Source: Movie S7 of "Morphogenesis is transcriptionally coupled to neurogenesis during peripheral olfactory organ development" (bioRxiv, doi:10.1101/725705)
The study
The authors film the forming olfactory organ in living zebrafish embryos and track early olfactory neurons (EON) and their progenitors, to test the roles of the transcription factor Neurog1, the chemokine receptor Cxcr4b and its ligand Cxcl12a in cell movement.

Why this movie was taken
It films a neurog1 hi1059 mutant carrying a transgene that expresses cxcr4b-mCherry under the -8.4 kb neurog1 fragment, for comparison with embryos of other genotypes. Green is GFP from Tg(-8.4neurog1:gfp), which labels EON among other cells. Three successive parts: the acquisition, tracking of one anterior EON, and a still of its track. The track is cyan for the early phase (12-18 hours post-fertilisation, hpf) and grey for the late phase (18-27 hpf). Confocal stacks every 7 min, from 12 to about 27 hpf; printed clock 0:00:00 to 14:39:47 (h:min:s). Scale bar 40 µm. mCherry is not visibly shown.

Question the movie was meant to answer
How does an anterior EON move during the early and late phases in a neurog1 mutant carrying the cxcr4b transgene?

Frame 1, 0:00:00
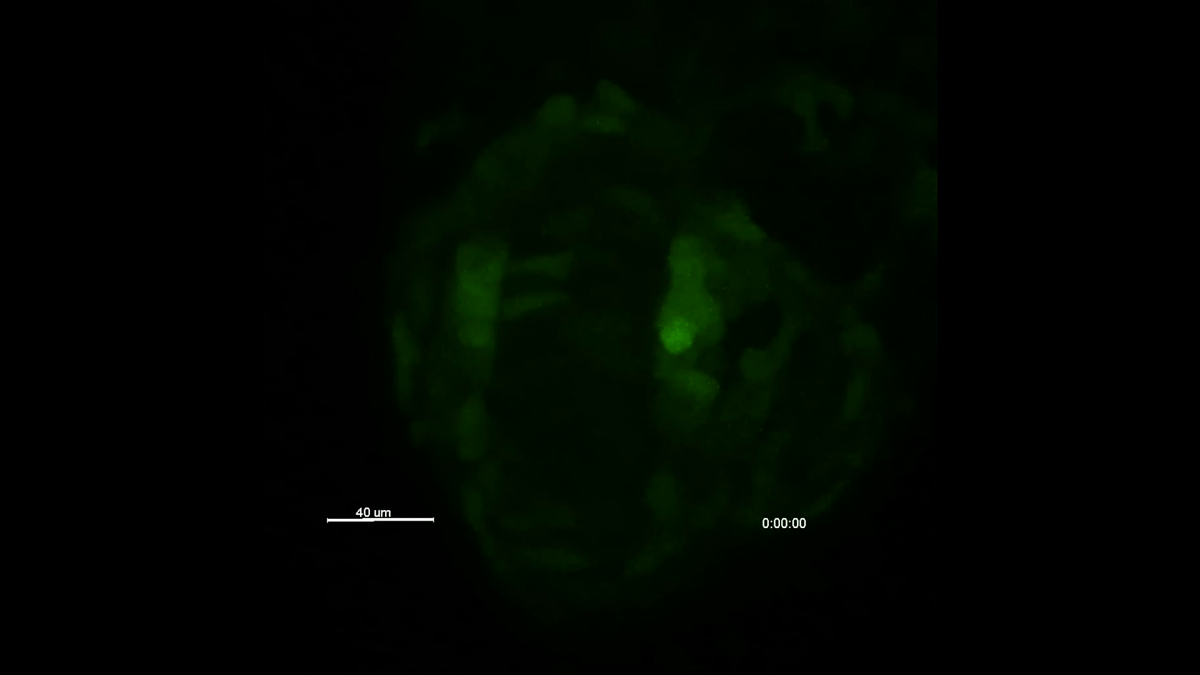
The film follows the olfactory placodes, paired groups of cells beside the anterior neural tube that build the nose. In zebrafish, early olfactory neurons and their progenitors begin as elongated domains flanking the forebrain and converge into two compact clusters; from other work, anterior cells travel toward the posterior during the early phase. Neurog1 drives this early neurogenesis and also cxcr4b expression, so neurons lacking it should respond poorly to the chemokine Cxcl12a. Here the neurog1 fragment supplies Cxcr4b in a mutant, testing whether the receptor alone can restore guidance to an anterior EON. The reporter fragment can still be active without functional Neurog1 protein, so GFP can mark cells that would have become EON.

At about 12 hpf, the system appears to be before convergence. GFP-positive cells lie in two loose, discontinuous bands on either side of a largely dark centre, probably the anterior neural tissue, rather than in compact clusters. Expression is weak and uneven, with one rounded cell far brighter than its neighbours, perhaps because it switched on the reporter earlier. A few thin, transversely elongated cells between the bands are probably neuroepithelial, so GFP alone does not identify an EON. A single frame cannot show whether guidance is restored.

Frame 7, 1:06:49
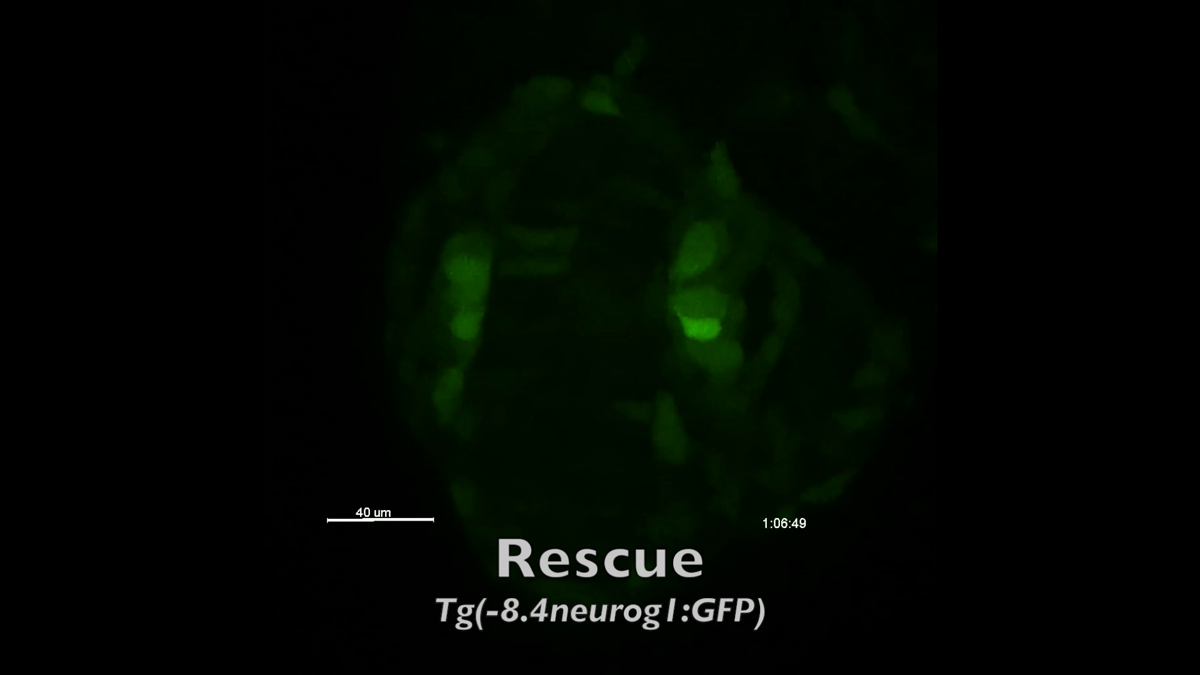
Individual cells are starting to rearrange, but the tissue has not yet condensed. One weakly GFP-positive cell, separate from the main group in one band, advances steadily toward it, covering about 24 µm along the band in 67 minutes. As it closes the gap it lengthens along its path, with a faint, narrow extension on its midline side that could be a process or a neighbouring cell. This probably reflects active crawling, since the tissue around it moves less and in another direction: both bands spread away from the midline, one by about 4 µm and the other, with its brightest cell, by about 9 µm. The cell moves in a direction that would help convergence, but I cannot tell whether it is an anterior EON, since the axis is unmarked.

The brightest cell loses its rounded shape within 11 minutes and then stays flattened against a neighbour. That suits cell-cell adhesion and packing; rounding for mitosis is possible, but no clear daughter pair appears. Cells in both bands look more distinct, while the transverse cells between them persist. The "Rescue" label names the experiment; restored guidance is not yet demonstrated.

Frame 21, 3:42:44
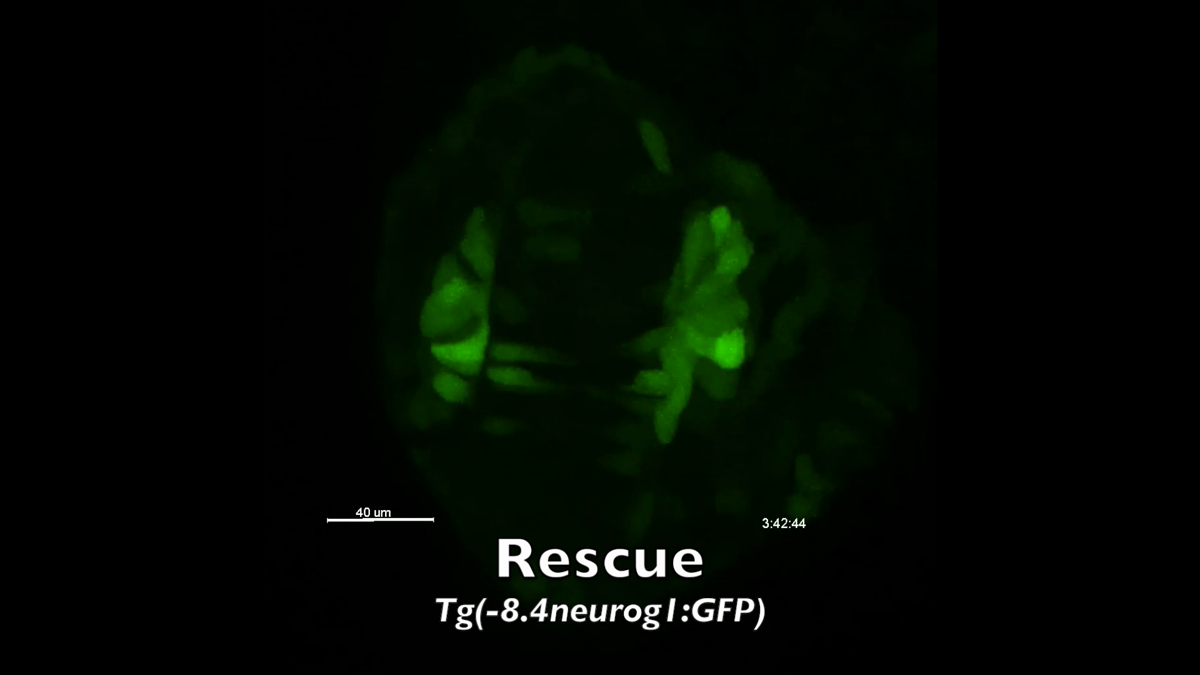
The placodal groups are now condensing as individual cells join and pack together. On one side, a separate cell reaches the end of its cluster by about 3:20; on the other, the cell that had been advancing largely stalls, then the gap closes as GFP-positive cells bridge it. GFP rises in both clusters, so the reporter is active without functional Neurog1; accumulation of stable GFP probably adds to the increase.

A spindle-shaped cell on the outer rim moves about 26 µm toward one cluster, mostly after 2:24, with its tapered end pointing ahead. This suggests directed crawling, and it could be an anterior EON if that end is anterior, but it has not yet joined.

The faint midline extension noted earlier is now better read as a separate neighbouring cell. Similar cells facing one another across the midline, tapering inward, are probably neuroepithelial cells or young neurons of the forebrain. Cxcr4b's contribution cannot be judged without the control.

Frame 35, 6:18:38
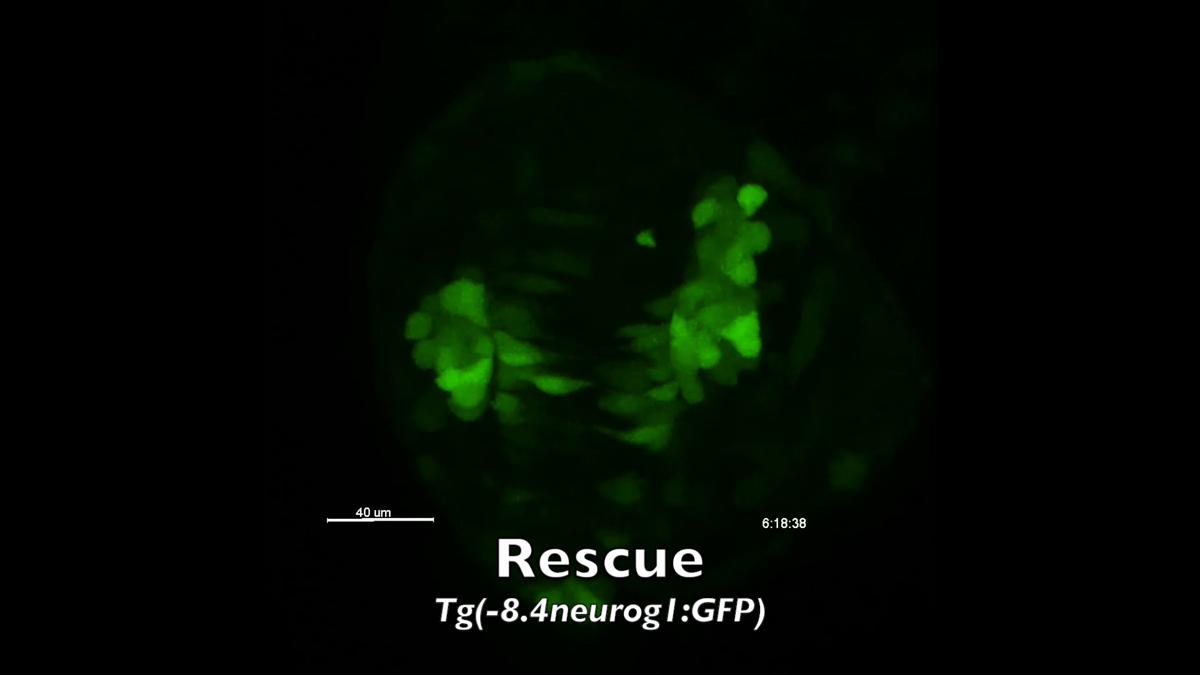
Convergence continues as the film nears the end of the early phase, at about 18 hpf, but the two placodal groups are uneven. In one, the cell capping the presumed anterior end moves about 25 µm inward, fastest before 5:00, and the group shortens from about 70 to 55 µm and rounds up, probably through crawling plus adhesive packing. The other remains over 80 µm long: its opposite end draws in, while its leading cells shift toward the spindle-shaped cell. That cell covers about 25 µm and reaches the cluster by 5:56, so active migration persists without Neurog1. Tilt could contribute to the asymmetry, and rescue still needs the control.

More GFP-positive cells are distinct, through new expression, division or arrival. Across the midline, tapered cells also multiply; one body shifts inward, perhaps by nuclear migration within the neuroepithelium. A small angular cell appears between the clusters at 5:22 and changes shape; it could be a stray migrating cell or a macrophage carrying GFP-positive debris.

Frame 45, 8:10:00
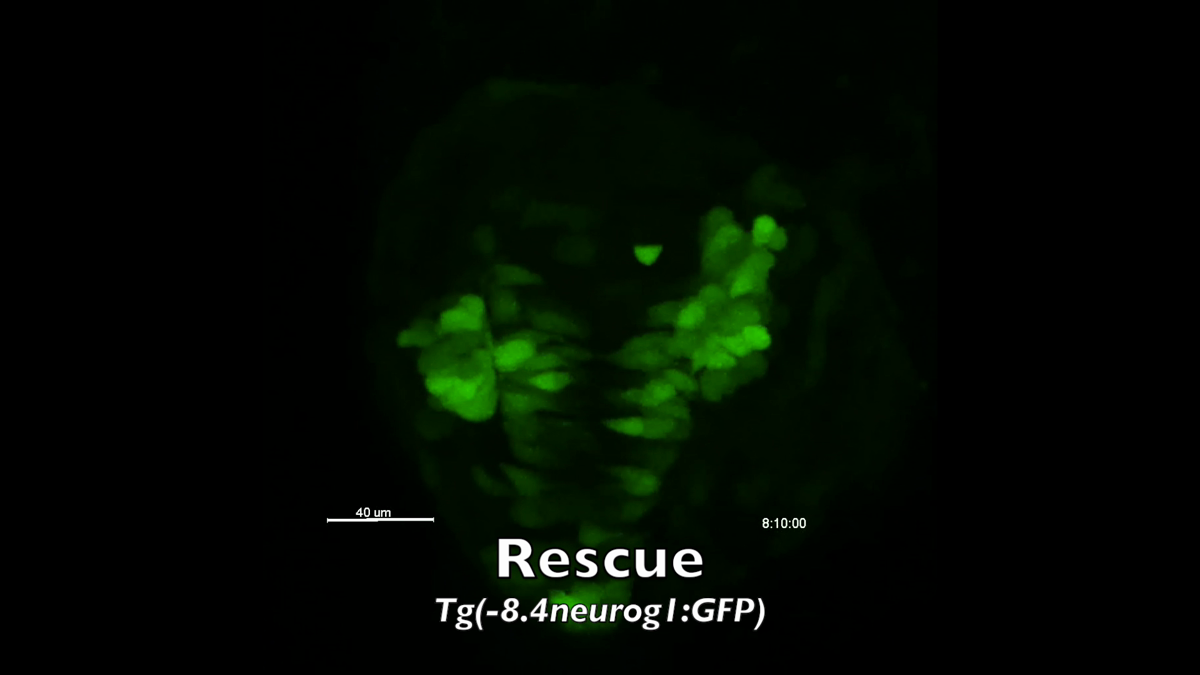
The placodal groups keep compacting as the film passes the 18 hpf boundary into the late phase, and the lagging group is now catching up. It shortens from about 84 to 72 µm, mainly because its presumed anterior end draws in, with the bright cell there moving roughly 12 µm while the opposite end barely moves. Part of this may be whole-head drift, since the head margin shifts the same way. At the opposite end, a cell is left on a thin neck near 6:40, rounds up, then is flanked by cluster cells by 7:36, probably through adhesion and local rearrangement. The other group is already compact and changes less, keeping a flat face against the forebrain, probably at a tissue boundary.

Forebrain cells brighten and new rows become visible, so reporter activity spreads there without Neurog1 protein. The lone angular cell between the clusters enlarges and changes shape but scarcely travels, which weakens the roaming-macrophage idea.

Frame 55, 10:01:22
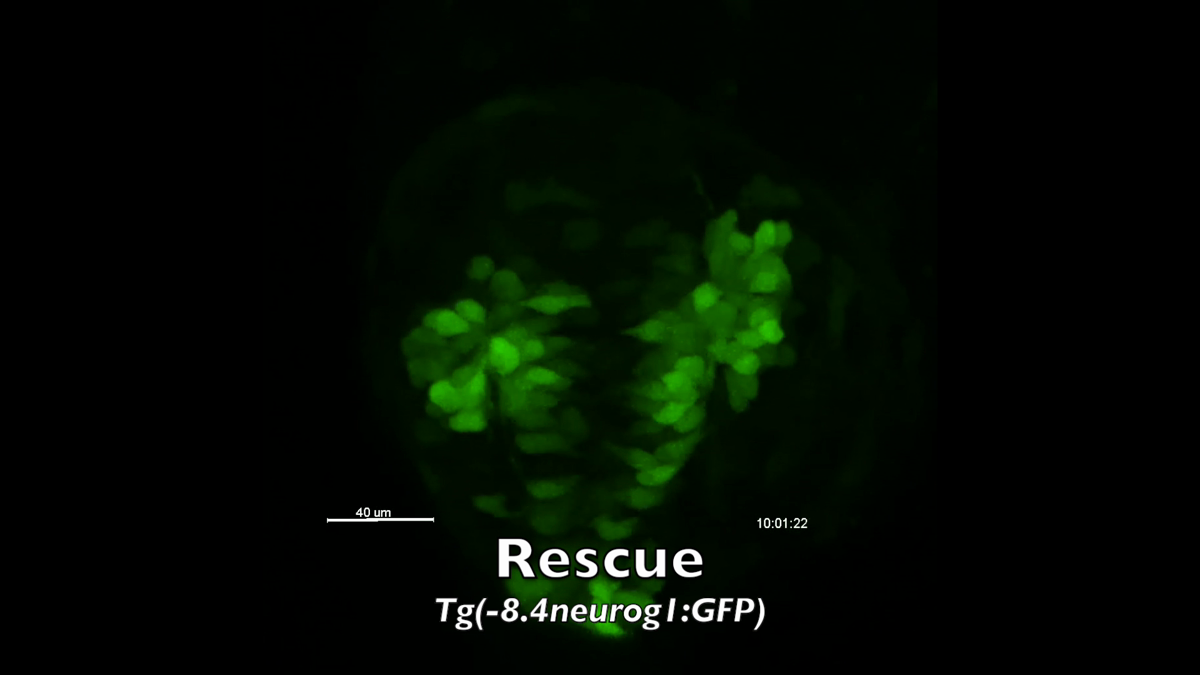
The convergence of the lagging placodal group has largely stopped. It stays near 72-75 µm long, so I would temper my earlier "catching up". Its cells keep rearranging within the group, as expected if late-phase movement is mostly local packing. From about 9:28 a thin process, roughly 15 µm long, reaches beyond the presumed anterior end and persists. It could be a growth-cone-tipped axon or a migratory protrusion. The other group keeps its overall size, but its cells become more distinct and some taper toward the forebrain boundary, perhaps as they polarise into neurons.

The lone cell between the clusters shrinks from about 8:32 to a speck by 9:28, then vanishes, most likely through death and fragmentation, although leaving the imaged depth is possible.

In the forebrain, a cell rounds up by 8:43, then its body appears to shift outward about 7 µm, possibly by nuclear migration; no daughter pair is clear. Reporter activity spreads to more anterior cells there. Receptor rescue remains untested without the control.

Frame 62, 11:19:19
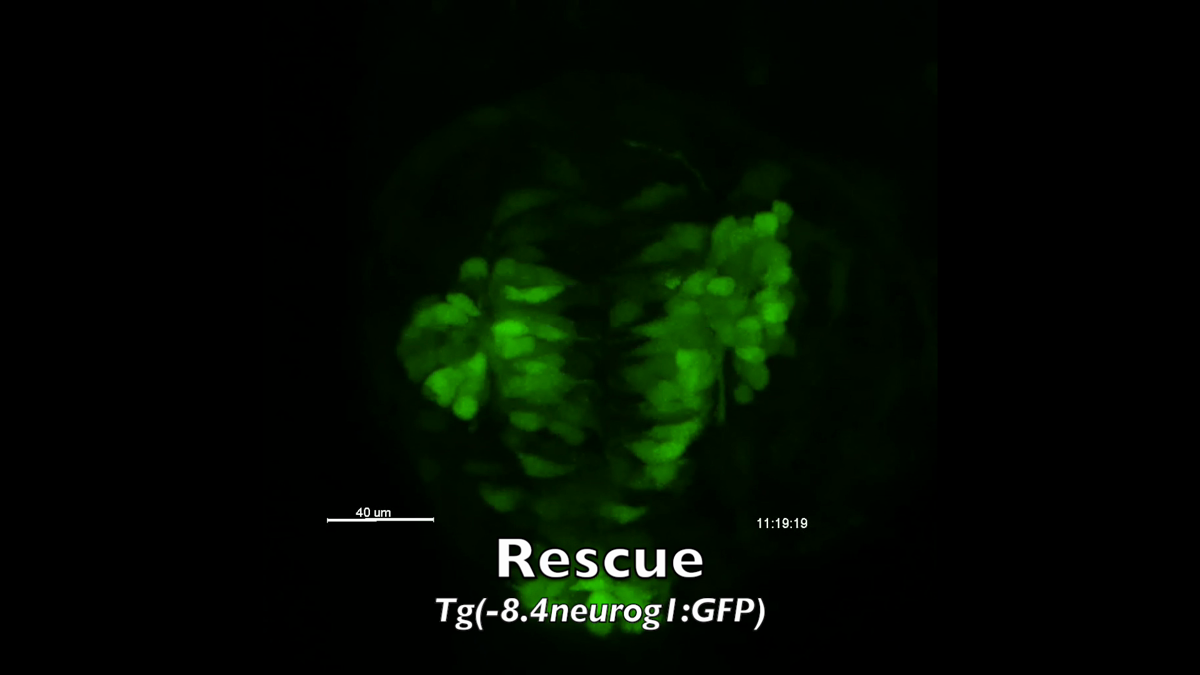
The placodal groups have entered a stable phase in which neuronal differentiation is more evident than further convergence. The lagging group stays about 75 µm long while its cells keep exchanging neighbours, and one even edges outward at the presumed anterior end. The thin process there now arcs toward the midline and spans roughly 35-40 µm, with no cell bodies following. That favours an axon over the migratory protrusion I allowed earlier, though its parent cell is unresolved. A second straight process, about 20 µm long, becomes clear along the forebrain boundary by 10:57, possibly another axon.

At the junction of this group with the forebrain, one bright cell spreads and is replaced by an adjacent pair by 10:45, suggesting division, although a neighbour could have moved in. Nearby, a bright speck becomes granular, like dying-cell debris.

Forebrain cells fill in as reporter activity spreads, some with fine midline-directed processes. Late stability alone does not establish Cxcr4b rescue.

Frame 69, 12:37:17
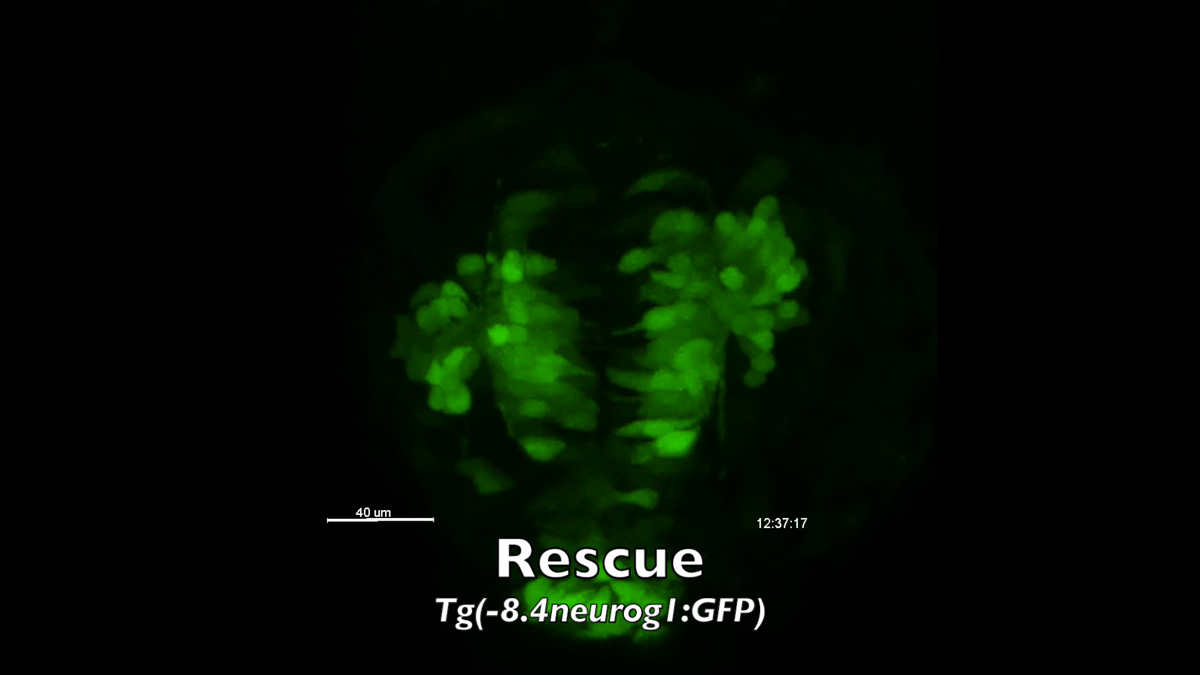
The placodal groups largely hold their positions while differentiation continues. The lagging group rounds slightly, from about 76 to 72 µm long, its cells crowding around a darker middle; that is probably local packing rather than renewed migration. The other group's outer rim becomes angular, perhaps as neurons extend dendrites or short protrusions.

The arcing process first lengthens, reaching about 48 µm toward the midline by 11:52, so it is still growing like an axon. Its shaft then thins and breaks into separate specks between 12:03 and 12:15, with some distal specks remaining at 12:37. The axon may have fragmented, or much of it may have left the imaged depth. Its base lies in the groove between placode and forebrain, so either tissue could own it. The straight process beside the forebrain persists and probably lengthens, while a beaded, axon-like one appears along the opposite margin.

In the forebrain, a bright cell rounds up at the outer margin by 12:15; mitosis there would be unusual, as neuroepithelial cells normally divide apically, so a neuron settling basally seems likelier. Neighbours on the other side show clearer midline-directed tapers, suggesting retained apical attachments. None of this isolates Cxcr4b's effect.

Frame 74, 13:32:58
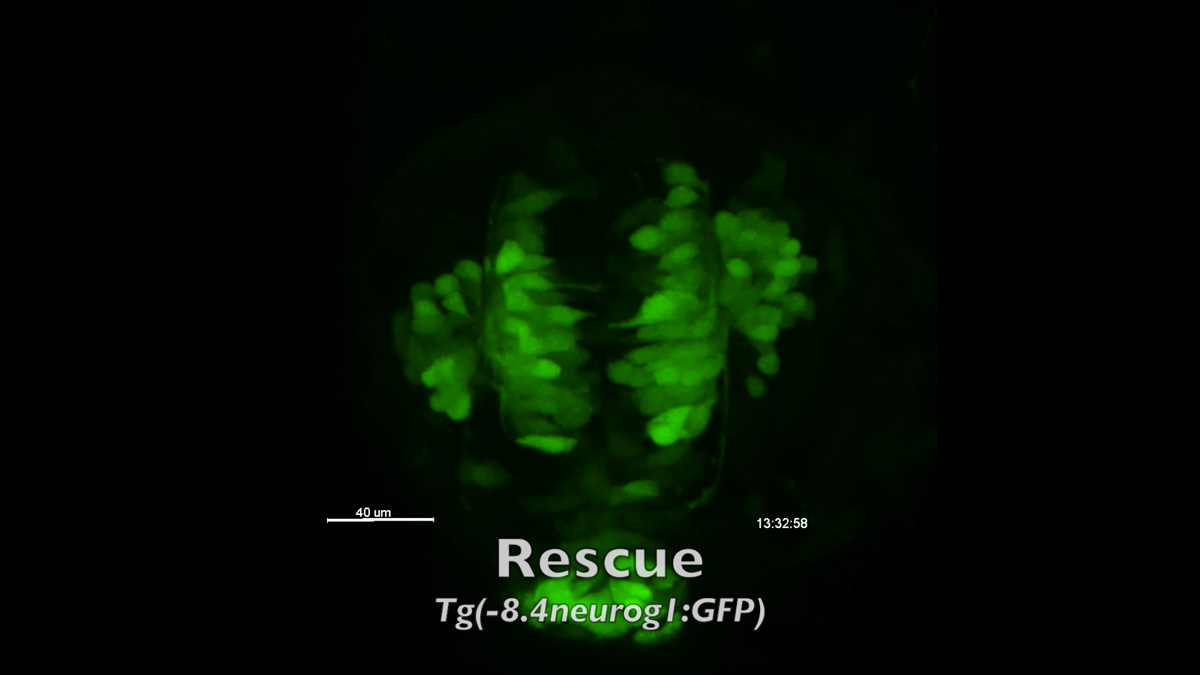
The late-phase system is putting its effort into wiring and cell sorting rather than bulk migration. The process along the forebrain edge beside the lagging group extends as a beaded thread and turns toward the midline. A faint thread already runs toward the midline by 13:10, and a brighter swelling moves round the bend behind it by 13:21-13:32, probably a growth cone following an earlier axon. This strengthens the axon reading, although it could belong to a forebrain tract rather than an olfactory neuron; telencephalic neurons also send early commissural axons in zebrafish (PMC6372587).

The lagging group shortens slightly because, at its posterior end, the last cell separates from its neighbour by about 12:59 and stays isolated, probably through weakened adhesion or displacement during local packing; without that cell the group measures about 61 µm. In the opposite group, some cells taper toward the forebrain, consistent with neuronal polarisation, and a cell that had stayed just beyond its presumed anterior end now connects to it through a short chain of cells.

In the forebrain, the bright cell I thought was settling basally appears to shift about 7 µm inward after 13:10, which weakens that idea. Several neighbours keep sharp midline-directed processes, while one bright cell rounds and loses its visible taper, perhaps detaching apically. Cxcr4b's contribution still cannot be isolated.

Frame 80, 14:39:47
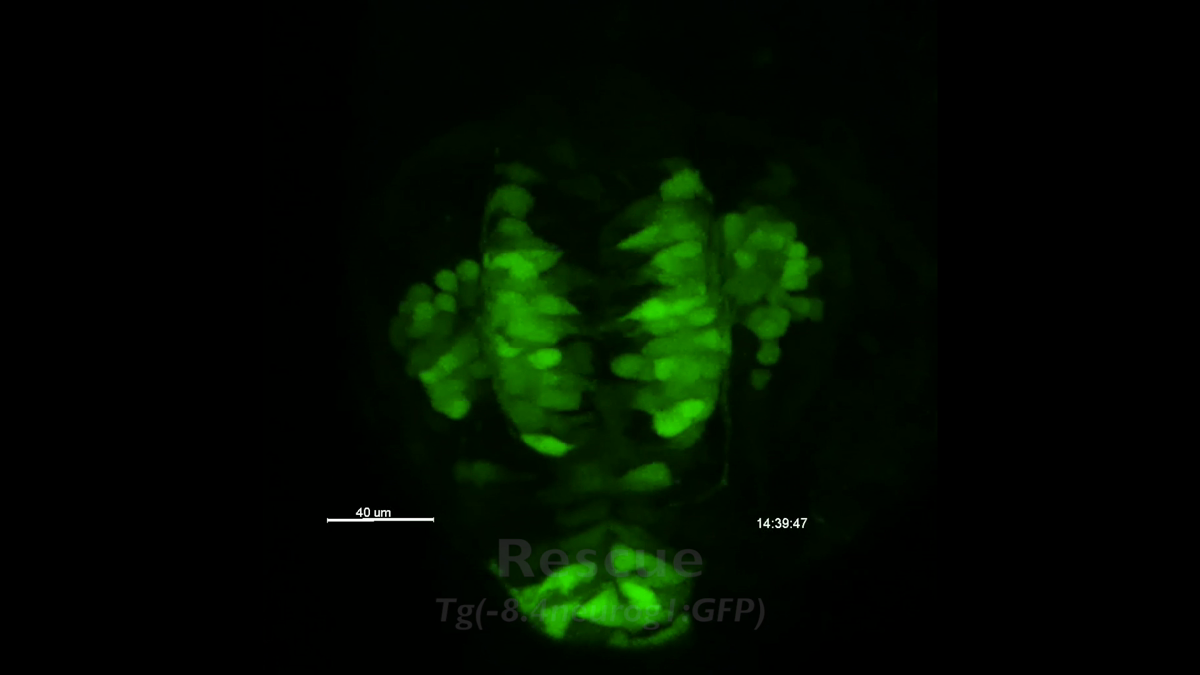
The placodal groups end the acquisition, at about 27 hpf, in the arrangement they reached hours earlier, so the remaining changes are local and neuronal. The lagging group measures about 58 µm, or 66 µm with its separated posterior cell, which remains about 10 µm behind without rejoining or drifting away and is probably left out of packing rather than migrating. The rest of that group crowds around a darker middle. The opposite group, counting its chain of anterior cells, is now about as long, so the earlier difference in length has largely gone.

Beside the forebrain, the beaded process keeps its sharp turn, but its bright tip fades by 13:55, leaving a faint thread toward the midline. The growth cone may have advanced and thinned, or left the imaged depth.

In the forebrain, a long midline-directed process is still present at 14:06 and lost by about 14:17, possibly through apical detachment. One rounded cell stays in its row, while another, across the midline, points toward the midline again by 14:17, so rounding need not mean detachment. A bright cell again lies at the outer margin by 14:06, so the recent inward shift probably did not last, unless neighbours were confused. A lone cell between the forebrain and the more distant GFP-positive cluster enlarges and brightens, suggesting continued reporter expression. Testing rescue needs the anterior EON track and the controls.

